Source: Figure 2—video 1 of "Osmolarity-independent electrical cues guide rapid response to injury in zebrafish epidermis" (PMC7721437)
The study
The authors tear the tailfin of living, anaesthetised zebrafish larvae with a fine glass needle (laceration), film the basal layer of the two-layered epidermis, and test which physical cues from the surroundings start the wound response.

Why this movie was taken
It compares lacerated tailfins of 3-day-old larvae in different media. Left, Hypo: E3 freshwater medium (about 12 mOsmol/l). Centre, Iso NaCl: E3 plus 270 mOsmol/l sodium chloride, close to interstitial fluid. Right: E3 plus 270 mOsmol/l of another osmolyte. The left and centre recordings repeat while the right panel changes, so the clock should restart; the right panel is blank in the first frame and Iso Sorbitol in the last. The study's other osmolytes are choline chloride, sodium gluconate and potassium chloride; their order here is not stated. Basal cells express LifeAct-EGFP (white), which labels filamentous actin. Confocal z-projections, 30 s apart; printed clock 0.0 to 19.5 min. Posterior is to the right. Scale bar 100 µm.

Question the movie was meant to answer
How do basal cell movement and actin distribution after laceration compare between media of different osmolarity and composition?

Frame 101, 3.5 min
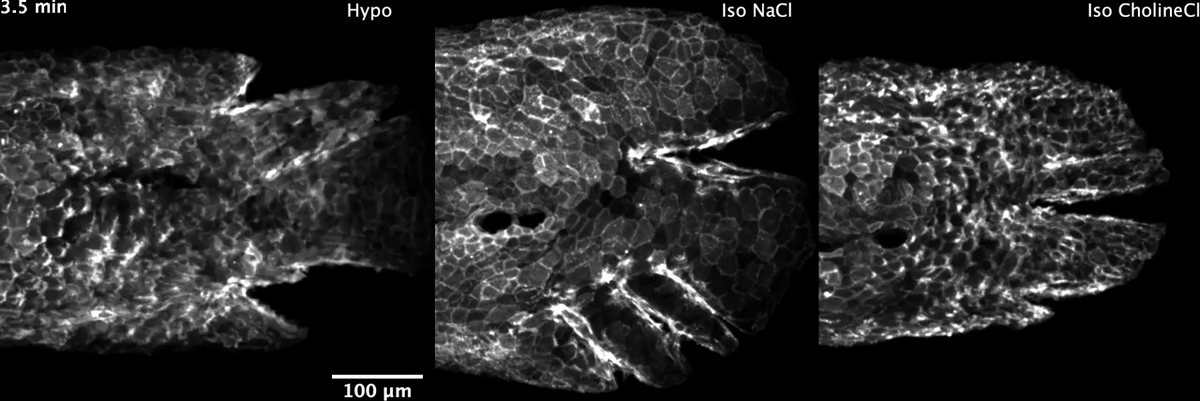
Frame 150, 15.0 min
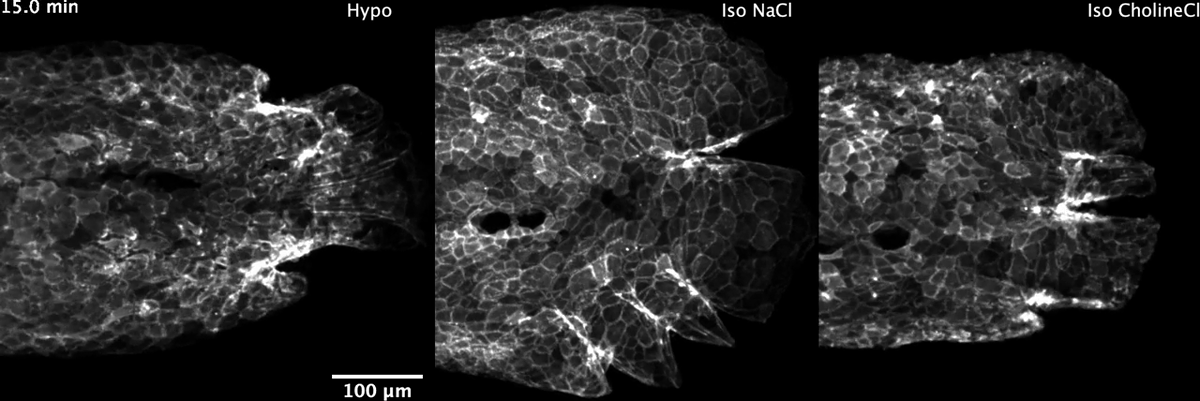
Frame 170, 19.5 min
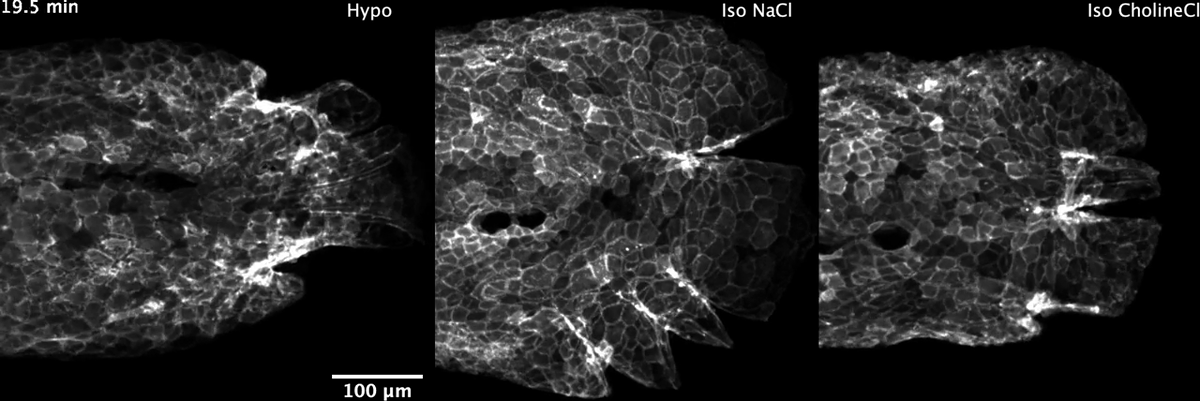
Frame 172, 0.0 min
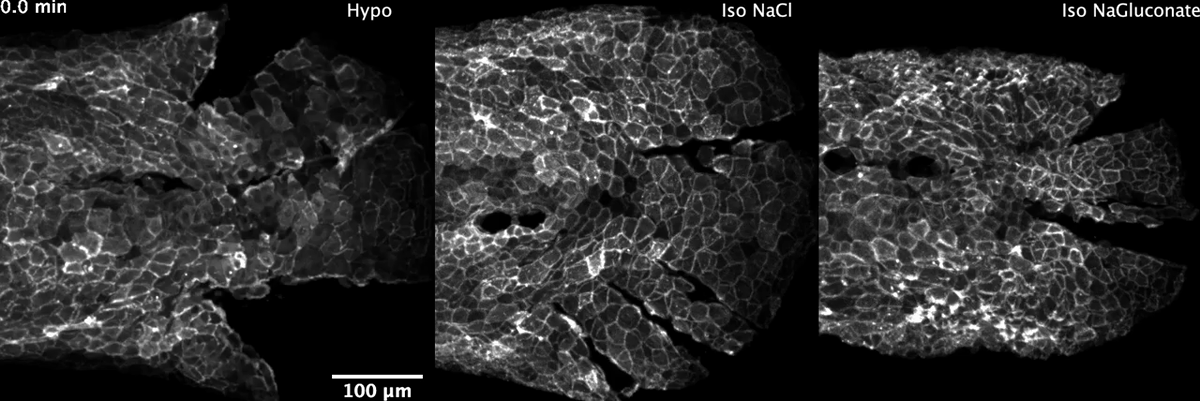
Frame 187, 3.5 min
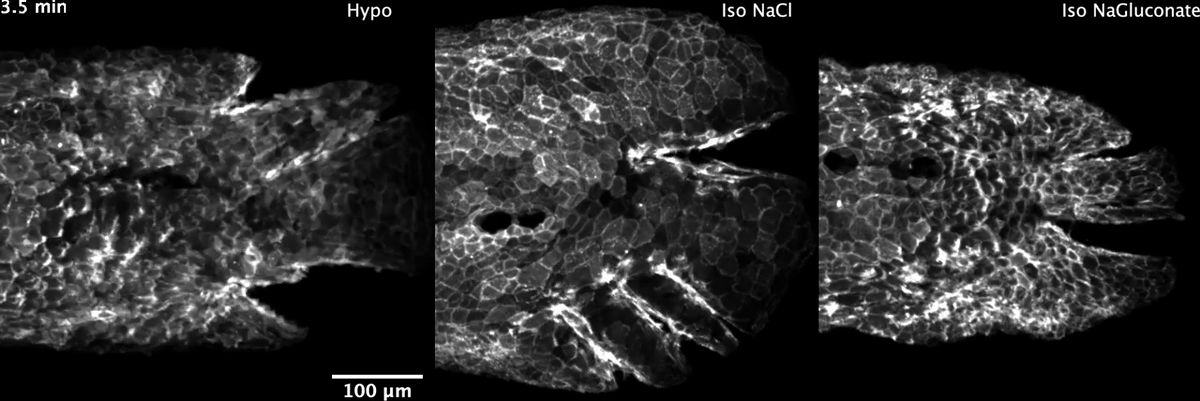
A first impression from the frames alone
An F-actin bridge crosses tissue between separate wounds and links their cleft-base foci. In choline, a transverse F-actin strut joins the foci of two neighbouring clefts. It is absent at 4.5 min, clear by 12.5 min and still present at 19.5 min. It crosses the base of a lobe instead of following a wound margin. In gluconate late foci also line up across the lobe neck, and in sorbitol faint transverse fibres lie between foci at 16.5-19.5 min. The bridge could be a supracellular actomyosin cable linking two wound cables, a line where tailward-moving and headward-drawn sheets meet, a fold, or the edge of a basal sheet that has split from its distal part. The last reading would also explain the sparse distal lobes. The notes describe the foci but not this link.

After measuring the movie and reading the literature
Stretched cells may span tissue between two wounds
In one of six torn zebrafish fins shown, a bright actin band appears across the strip of skin between two cuts, close to where skin moving tailward meets skin drawn back headward; it may be one or two sideways-stretched cells rather than a special cable, but this could not be tested.

Tests that would settle what the band is (z-sections, membrane label, myosin, laser cut) cannot be run on this projection, so mechanism is untested. What can be said is the following.

When the choline-treated fin is torn, a narrow strip of skin is left between two clefts. Its cleft bases contract into bright actin foci, and from about 7 to 9 minutes a band about 40 um long crosses the intact neck between them. It exceeds the same-frame null at 0 of 18 time points before 9 min and 22 of 22 afterwards. Saturation does not create it. The orientation measure is only borderline.

It is clear in 1 of 6 fins. Gluconate and sorbitol have partial, fainter outlines that do not beat their nulls consistently; KCl has tubular outlines that do not cross; NaCl has aligned cells, partly from the start, without a strut. Figure 1-video 1 does not repeat it.

The tissue around the band was tracked by three methods that agree. Proximal skin moves tailward while the lobe is drawn headward: at 9-12 min, +1.8 um/min at x 1055 and -1.6 at x 1100. The strut sits about 10 px proximal of the sign change and consists of tissue carried in from the proximal side; the segment beyond it shortens by more than half. So the first reader's 'meeting line' alternative has direct support in this fin.

Yet meeting flows are not enough. They occur in 4 of 4 isosmotic fins other than NaCl, and only one has a clear strut. NaCl has alignment without convergence. Pull from nearby foci may contribute, but that is inference, and the transverse velocity did not show it.

At close view the band consists of two lines 6-10 um apart ending in a triangle, as one or two elongated cells would. I favour that, at about 50%, but ran no control for the pairing, and a fold or two overlapping fin faces would look similar. Nothing measured supports a supracellular cable specifically.

The source paper describes contraction and wound-directed elongation, not this link; its choline still is from 5 min, too early, and Figure 2-figure supplement 1 does not show it. Stretching of cells toward contracting wounds is known. The remaining novelty is the two-wound geometry, in one fin, so the score is modest.

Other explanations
1. Fold, or superimposed signal from the two fin faces, about 20%. For: maximum projection of a two-sided fin; the measured converging flow could buckle a sheet, and buckling would also give paired lines. Against: no shadow or displaced double contour seen. Untestable without z.
2. Supracellular actomyosin cable linking the two wound cables, about 12%. For: joins both foci, persists at 22 of 22 time points after 9 min. Against: paired lines with a cell-like end, absent in 5 of 6 fins. Myosin was acquired in this line but not shown; untested.
3. Leading edge of a proximal basal sheet abutting or split from the distal lobe, about 15%. For: the strut is proximal tissue arriving at a front; the distal lobe is dim. Against: lengthwise actin lines continue distal to it and no open gap is seen.
4. Display, duplicated-frame or drift artefact, about 3%. Frames repeat (40 distinct time points), but the strut persists across distinct ones while neighbouring tissue moves in opposite directions.

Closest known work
Nearest opened: PMC3994776 (passages), Drosophila embryo wounds: several rows of cells stretch toward a contracting cable, shapes reflect local tension, rosettes form. Same: wound-directed cell stretching behind the edge. Different: one wound, no opposing sheets. Left as new: only the two-wound geometry, one clear fin, with measured opposing flow.
PMC7721437 (source; read in part, figures viewed): same movie; contraction and wound-directed elongation, no strut.
PMC5927524 (passages): adult zebrafish; Rock-dependent directed elongation far from the edge, mainly superficial cells, one wound.
PMC11361710 (passages): larval burn; Arp2/3-dependent basal migration, superficial cells appear pulled; no clefts.
PMC4309897 (abstract only): gap-edge contractility tensions surrounding tissue. Searches for links between adjacent wounds found no match; the search covers titles and abstracts only.

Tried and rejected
'Strut in every fin': rejected, clear in 1 of 6. AP convergence as sufficient cause: rejected, in 4 of 4 non-NaCl isosmotic fins with a clear strut in 1. Convergence as sole cause of interfocal alignment: rejected by NaCl. Flow as a tracking error: rejected by three methods. Orientation index as sole evidence: rejected, borderline in choline. Transverse velocity in the neck: noisy, inconclusive. Two-line count as proof of cells: not accepted, no control. Wound-margin origin: edges at frames 86-97 run along the lobe, not across it. Figure 1-video 1 stalk outlines: not counted as a repeat.

